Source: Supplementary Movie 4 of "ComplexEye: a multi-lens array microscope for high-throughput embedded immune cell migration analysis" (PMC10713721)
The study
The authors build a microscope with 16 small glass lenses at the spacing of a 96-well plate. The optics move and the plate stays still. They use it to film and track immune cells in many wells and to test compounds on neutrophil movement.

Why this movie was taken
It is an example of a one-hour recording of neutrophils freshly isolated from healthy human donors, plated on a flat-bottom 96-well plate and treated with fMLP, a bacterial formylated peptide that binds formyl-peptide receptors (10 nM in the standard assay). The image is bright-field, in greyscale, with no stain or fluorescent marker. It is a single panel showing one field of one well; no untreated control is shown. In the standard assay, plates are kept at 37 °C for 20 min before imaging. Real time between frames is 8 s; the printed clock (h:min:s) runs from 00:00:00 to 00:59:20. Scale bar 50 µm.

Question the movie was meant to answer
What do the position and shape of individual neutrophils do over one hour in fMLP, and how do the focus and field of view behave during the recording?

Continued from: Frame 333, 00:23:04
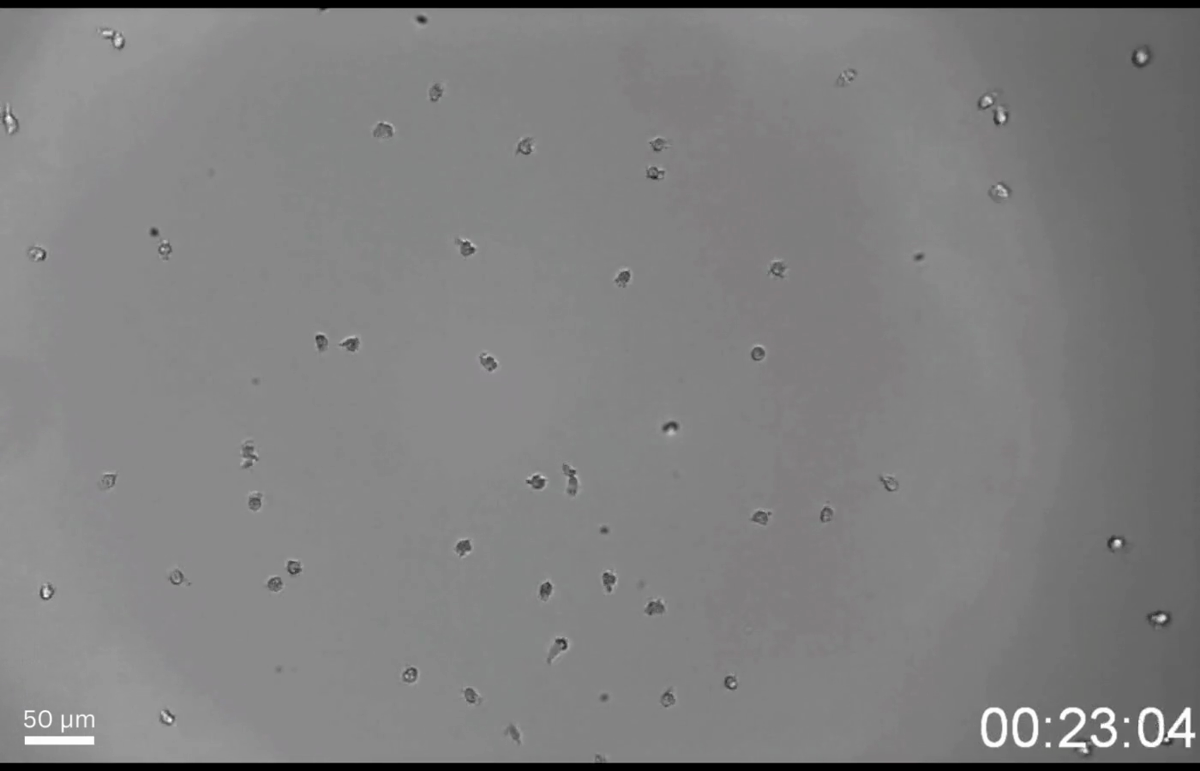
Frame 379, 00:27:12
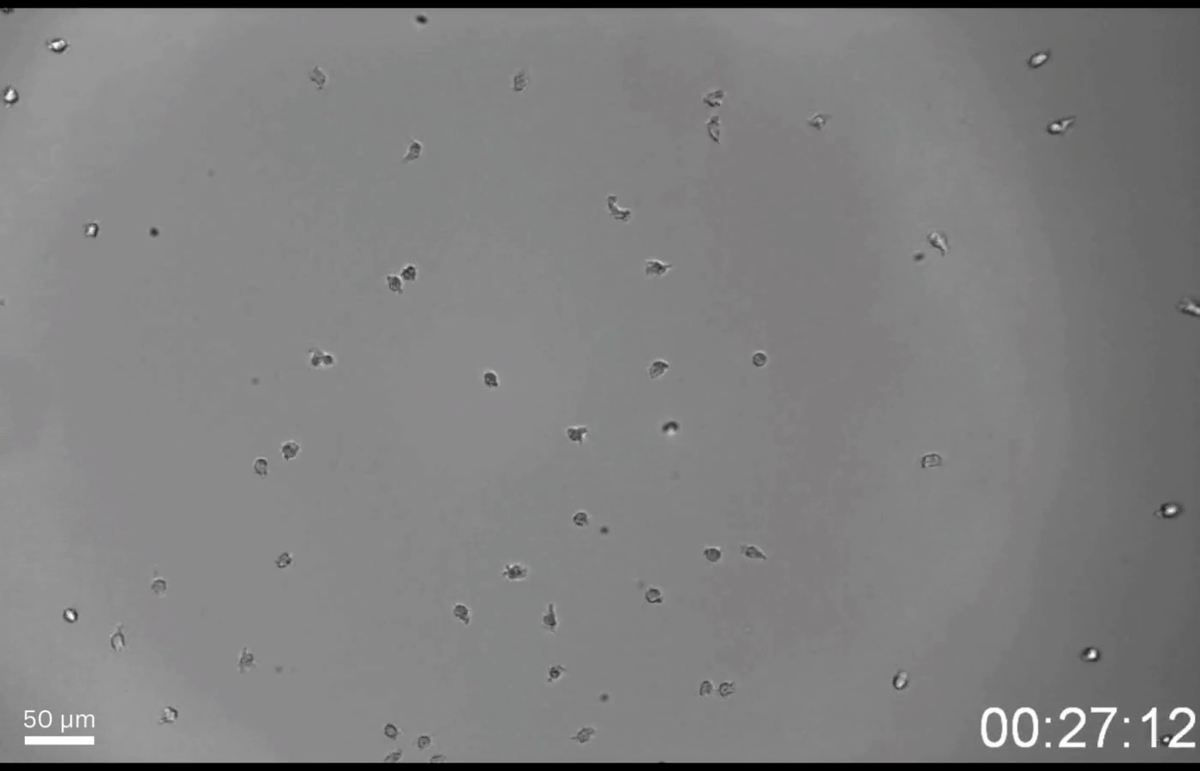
The neutrophils are still migrating strongly at 27 min, and a stalled cell can regain full speed. The angular cell that drew in its tail earlier stays within about 15 µm until 25:12. It then extends a thin rear and covers roughly 70 µm between 25:52 and 27:12, over 50 µm/min, so the earlier stall left no lasting defect. Here the rear probably releases continuously enough to keep up with the front.

At lower left, one of two neighbours stays within about 10 µm while the other stretches into a low-contrast spindle, probably spread thin, and travels nearly 60 µm. Their surroundings are similar, so internal polarity or adhesion probably sets the difference.

Left of centre, a cell becomes dumbbell-shaped, then two-lobed, with no visible arrival of a second cell; this is probably one constricted body rather than a contact. Just above it, two cells converge and touch, while the central pair parts to about 60 µm, again favouring chance encounters. The rounded former neighbour remains in place, as do the crescent-like body and the specks.

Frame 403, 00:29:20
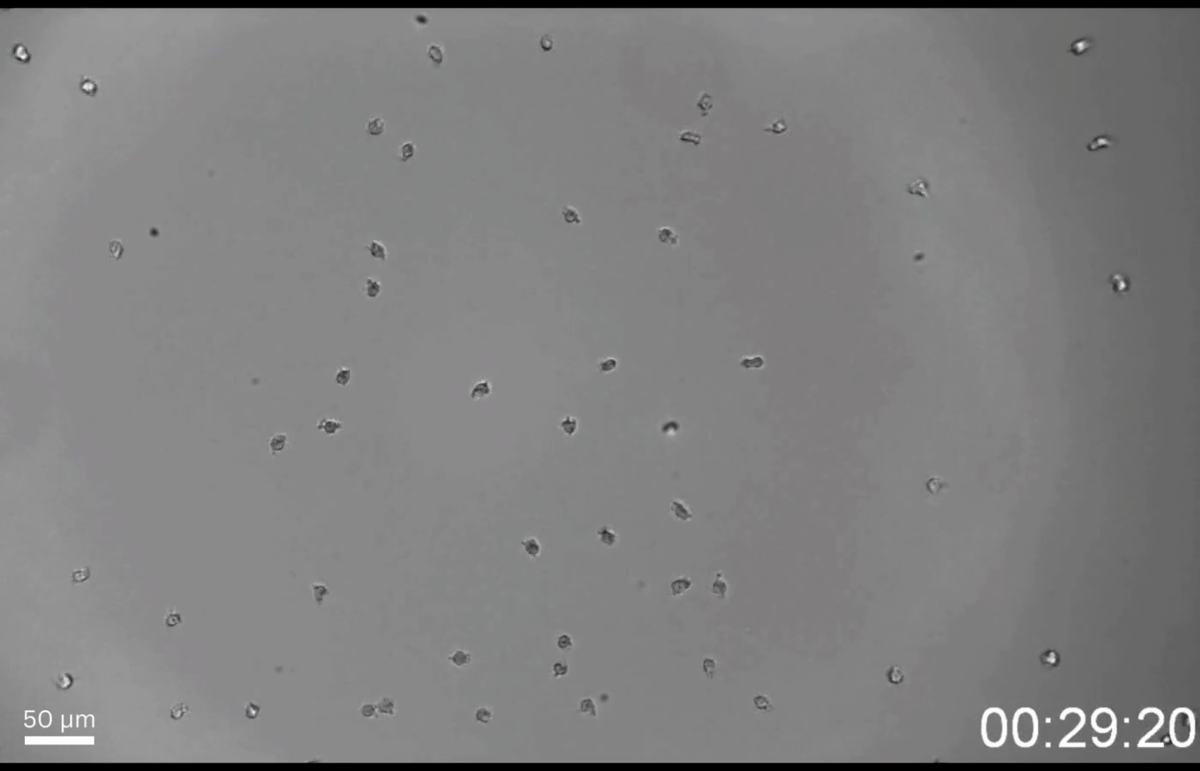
The neutrophils keep recovering from stalls, even after long rest. The rounded cell that barely moved for over ten minutes near the formerly tethered cell becomes two-lobed, about 17 µm long, by 29:20. No second cell is seen reaching it, so it is probably breaking symmetry after a dormant spell, though it has not yet travelled. The crescent-like body shows no such change.

Left of centre, the two-lobed cell narrows its rear lobe to a tail and becomes compact by 28:16. This supports my reading of one constricted body, whose rear myosin contraction probably drew in.

The touching pair just above shifts around each other, then parts to about 28 µm. At lower right, an elongated cell passes close to its neighbour and continues, covering about 60 µm in total (nearly 30 µm/min), so contact need not stop a run.

Another cell moves onto a fixed speck by 27:52 and stays there, hiding it. Engulfment is possible, but simple overlap explains this equally well.

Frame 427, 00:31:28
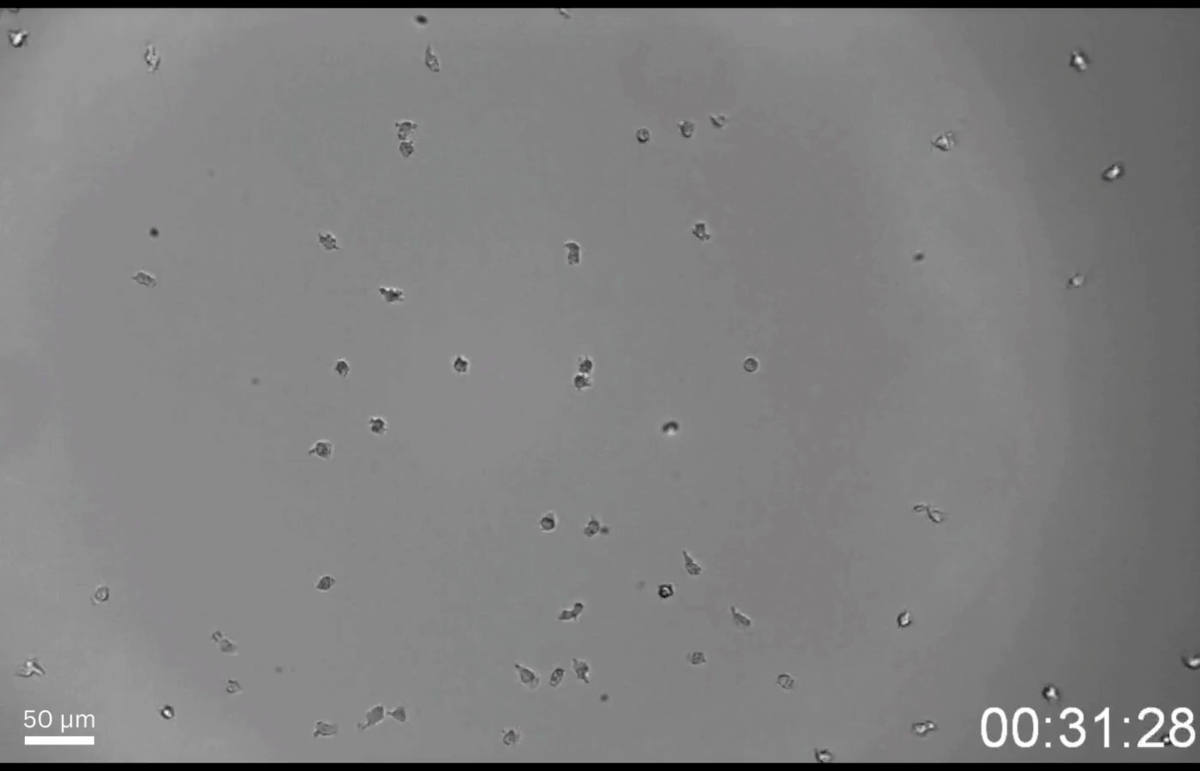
Breaking symmetry does not commit a neutrophil to crawling. The long-resting cell that had become two-lobed is still elongated at 31:04 but returns to a smooth, round outline almost in place by 31:28, so its new protrusion probably never gained traction or dominance. This weakens my reading that it was leaving dormancy. Another cell, at lower centre, stretches around 30:24 and then rounds up nearby, again separating shape change from travel.

The covered speck corrects another possibility: it reappears beside its cell at 29:36, is hidden again, then re-emerges at the same spot by 31:04. The cell was therefore probably just overlapping it, and engulfment is unlikely.

Other neutrophils keep crawling. One near the bottom covers about 50 µm (roughly 23 µm/min), ending elongated in a loose row with two others. Near the centre, a cell that crawled down from above meets one member of the pair that parted earlier, and they touch by 31:04, while a pair near the top stays in contact from about 30:24 onward. Contacts can thus outlast a minute, yet no growing cluster forms, so swarming remains unlikely.

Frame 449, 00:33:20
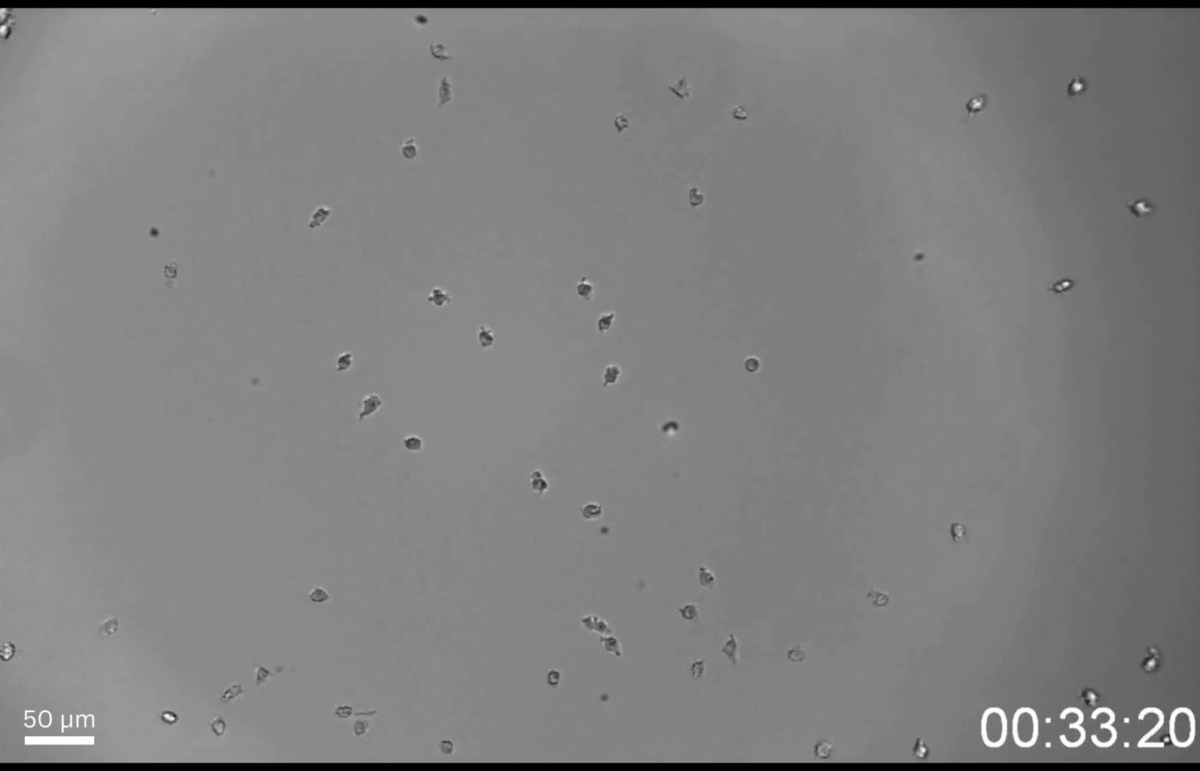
The neutrophils keep treating contact as temporary. The central pair touches until about 32:00, then parts to nearly 40 µm, and the top pair also separates after 32:00, ending about 45 µm apart. Two lower-centre cells come together by 32:16 and still touch at 33:20, while the loose row around them disperses. Recruitment would pull neighbours in, so this again favours chance encounters.

Rounding can reverse within seconds. The dark, compact lower-centre cell is paler and ruffled by 31:44, then moves about 20 µm, probably because renewed actin protrusion respread it before its front gained traction. The long-resting round cell still does not move, and the crescent-like body is unchanged.

Left of centre, a cell turns around 32:40 and stretches as it crawls about 45 µm away. At lower left, another has a thin process roughly 20 µm long, probably a rear that stays attached. The overlapping cell moves off and leaves its speck behind, further evidence against engulfment.

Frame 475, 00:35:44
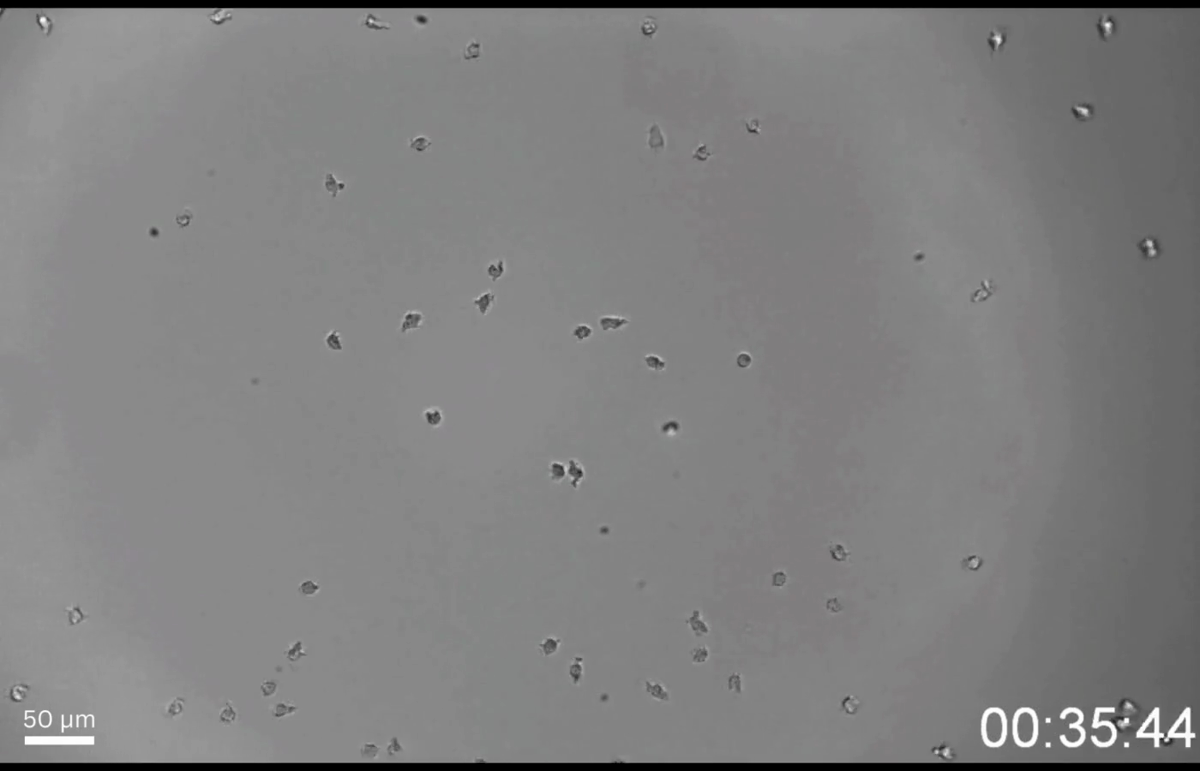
Encounters are now frequent, yet the neutrophils still do not recruit one another. The lower-centre pair that was touching has separated by 33:44. Its upper cell then meets a third around 35:20, and they part to about 25 µm. Near the centre, one of the recently parted cells takes a new partner from above, and a pair left of centre also touches, both around 34:48; each pair is over 20 µm apart by 35:44. Two cells below centre, initially about 44 µm apart, are in contact by 35:20 and still side by side. Such partner exchange suggests adhesion between cells is too weak to override their own fronts.

Left of centre, a cell with a tapered rear travels about 67 µm on a nearly steady course (28 µm/min), turning two-lobed on the way, so rear retraction keeps pace. At lower left, another rounds, elongates around 35:20 and shortens again within about 10 µm, probably without traction.

The long-resting round cell shifts about 6 µm without an obvious front, through weak crawling or loose attachment; the crescent-like body stays fixed.

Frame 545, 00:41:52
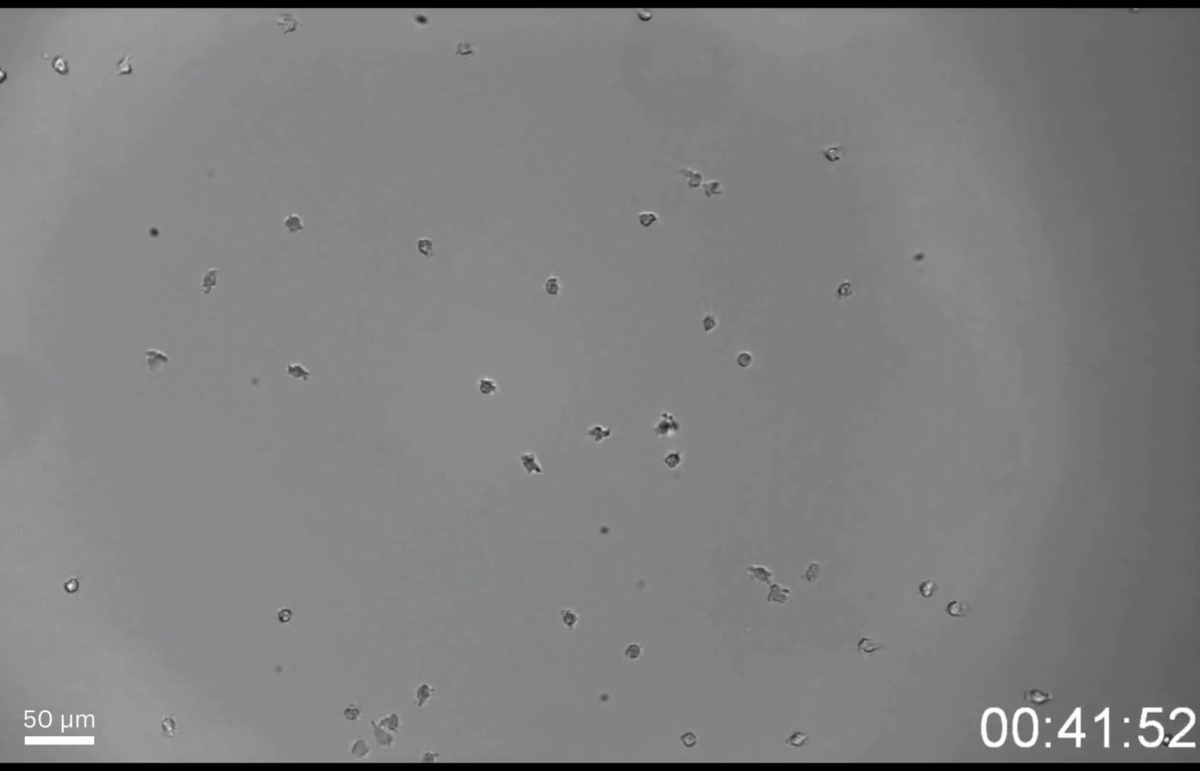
The neutrophils give the first hint of a local shared course. Near the centre, two cells touch at 39:44, one of them pale and fanned out a minute earlier, probably thinly spread. By 40:48 they have crawled roughly 20 and 40 µm toward the immobile crescent-like body, and from about 41:36 a ruffled neutrophil lies against or over it. A third, from the pair that touched below centre at 35:44, has worked its way to about 25 µm away. If the body is a dead cell it could release attractants. However, one of the approaching cells has already turned away, so chance remains as likely, and overlap is not proof of engulfment: another neutrophil crossed this body near 5 min without consequence.

Elsewhere polarity still wanders: the third cell's former partner goes about 40 µm, then doubles back, leaving them 100 µm apart. Small loose groups at the bottom left and lower right remain sparse, without sustained accumulation.

The long-resting round cell shifts by up to 7 µm and returns, favouring loose attachment over weak directed crawling.

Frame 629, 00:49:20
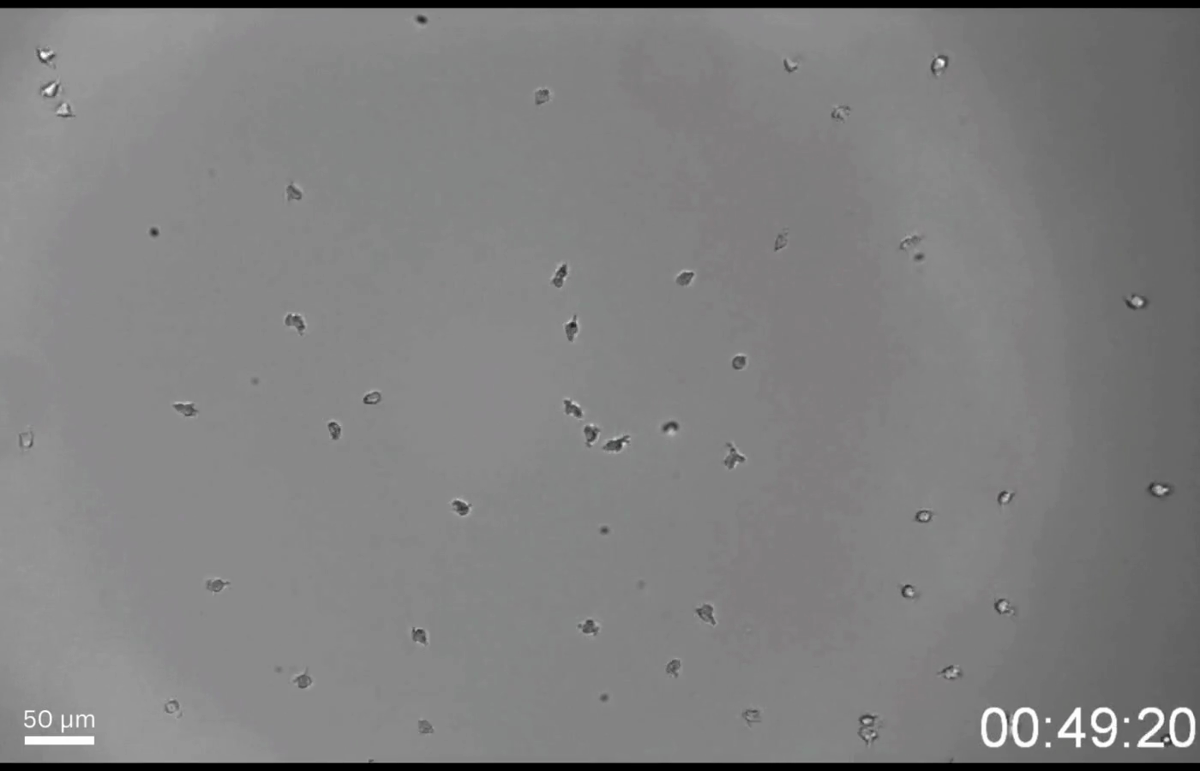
The neutrophils do not treat the crescent-like body as a target, which argues against an attractant source. The body re-emerges intact by about 42:48, so the ruffled cell had only crossed or touched it, neither engulfing nor shifting it. What persists is a loose trio on its left, probably the same three cells since 43:12. They repeatedly trade positions, two of them pressing close at 45:36, and at 49:20 they form a chain with about 20 µm spacing, the nearest still almost 40 µm from the crescent-like body. Weak mutual signalling, perhaps LTB4, or repeated turning could keep them near one another, but no growing cluster forms. The groups at bottom left and lower right have dispersed.

Further left, a cell advances about 35 µm by 46:56 and stretches to over 20 µm with a thin tail behind. It then stalls, becomes lobed and ends as a smooth oval, so its rear probably retracted as its front collapsed. Crawling continues at 49 min. The long-resting round cell stays within about 5 µm.

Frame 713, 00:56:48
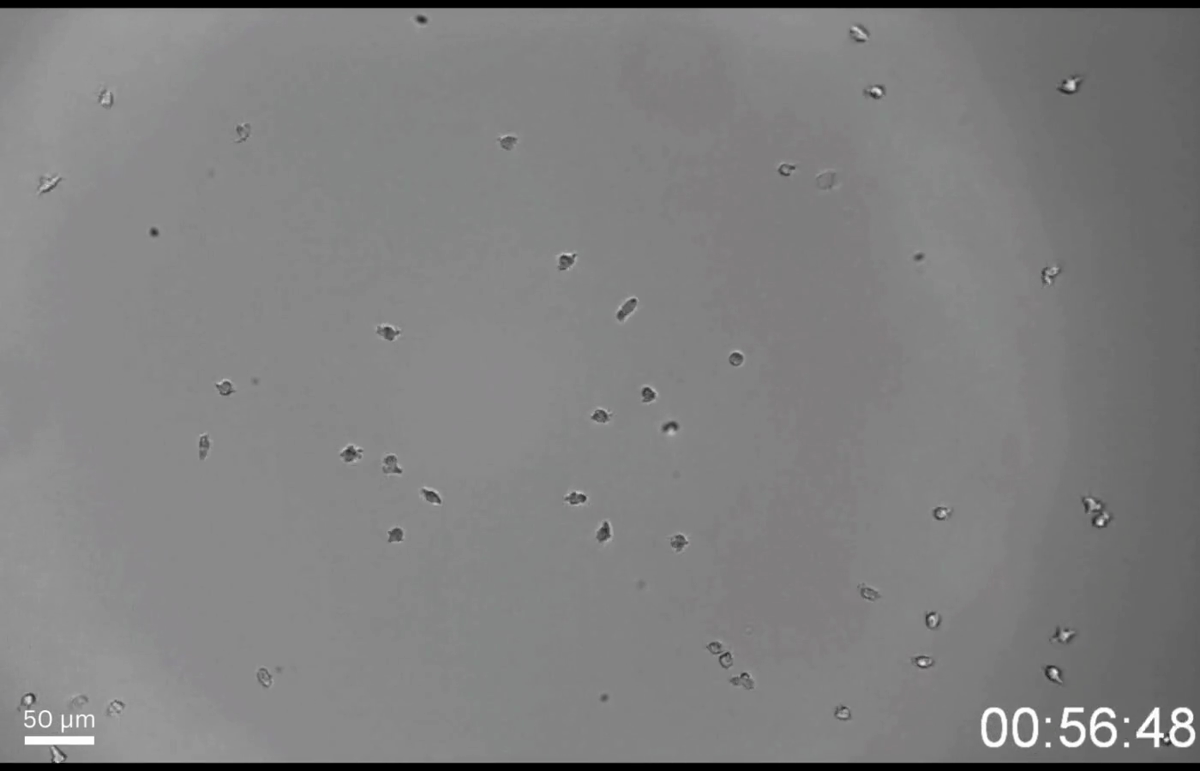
The neutrophils near the centre give up their loose grouping, which weakens my suggestion that mutual signalling held the trio together. One cell probably reaches the crescent-like body by 53:04, skirts it by 54:24 and ends over 20 µm away. The body neither moves nor retains it, further evidence against an attractant source. The other two drift away from it in parallel but slowly, ending about 30 µm apart.

To their right, a branched cell becomes smooth and round at 51:52, then re-forms protrusions and travels about 80 µm by 56:48 (roughly 16 µm/min), probably after rebuilding its front. The long-resting round cell stays within about 5 µm.

A looser group forms left of centre: two cells touch at 51:52, others arrive, and one leaves after 53:04. Three more line up at lower right. With this turnover, chance encounters still fit better than swarming. The specks keep their positions, so migration continues at nearly 57 min without stage drift.

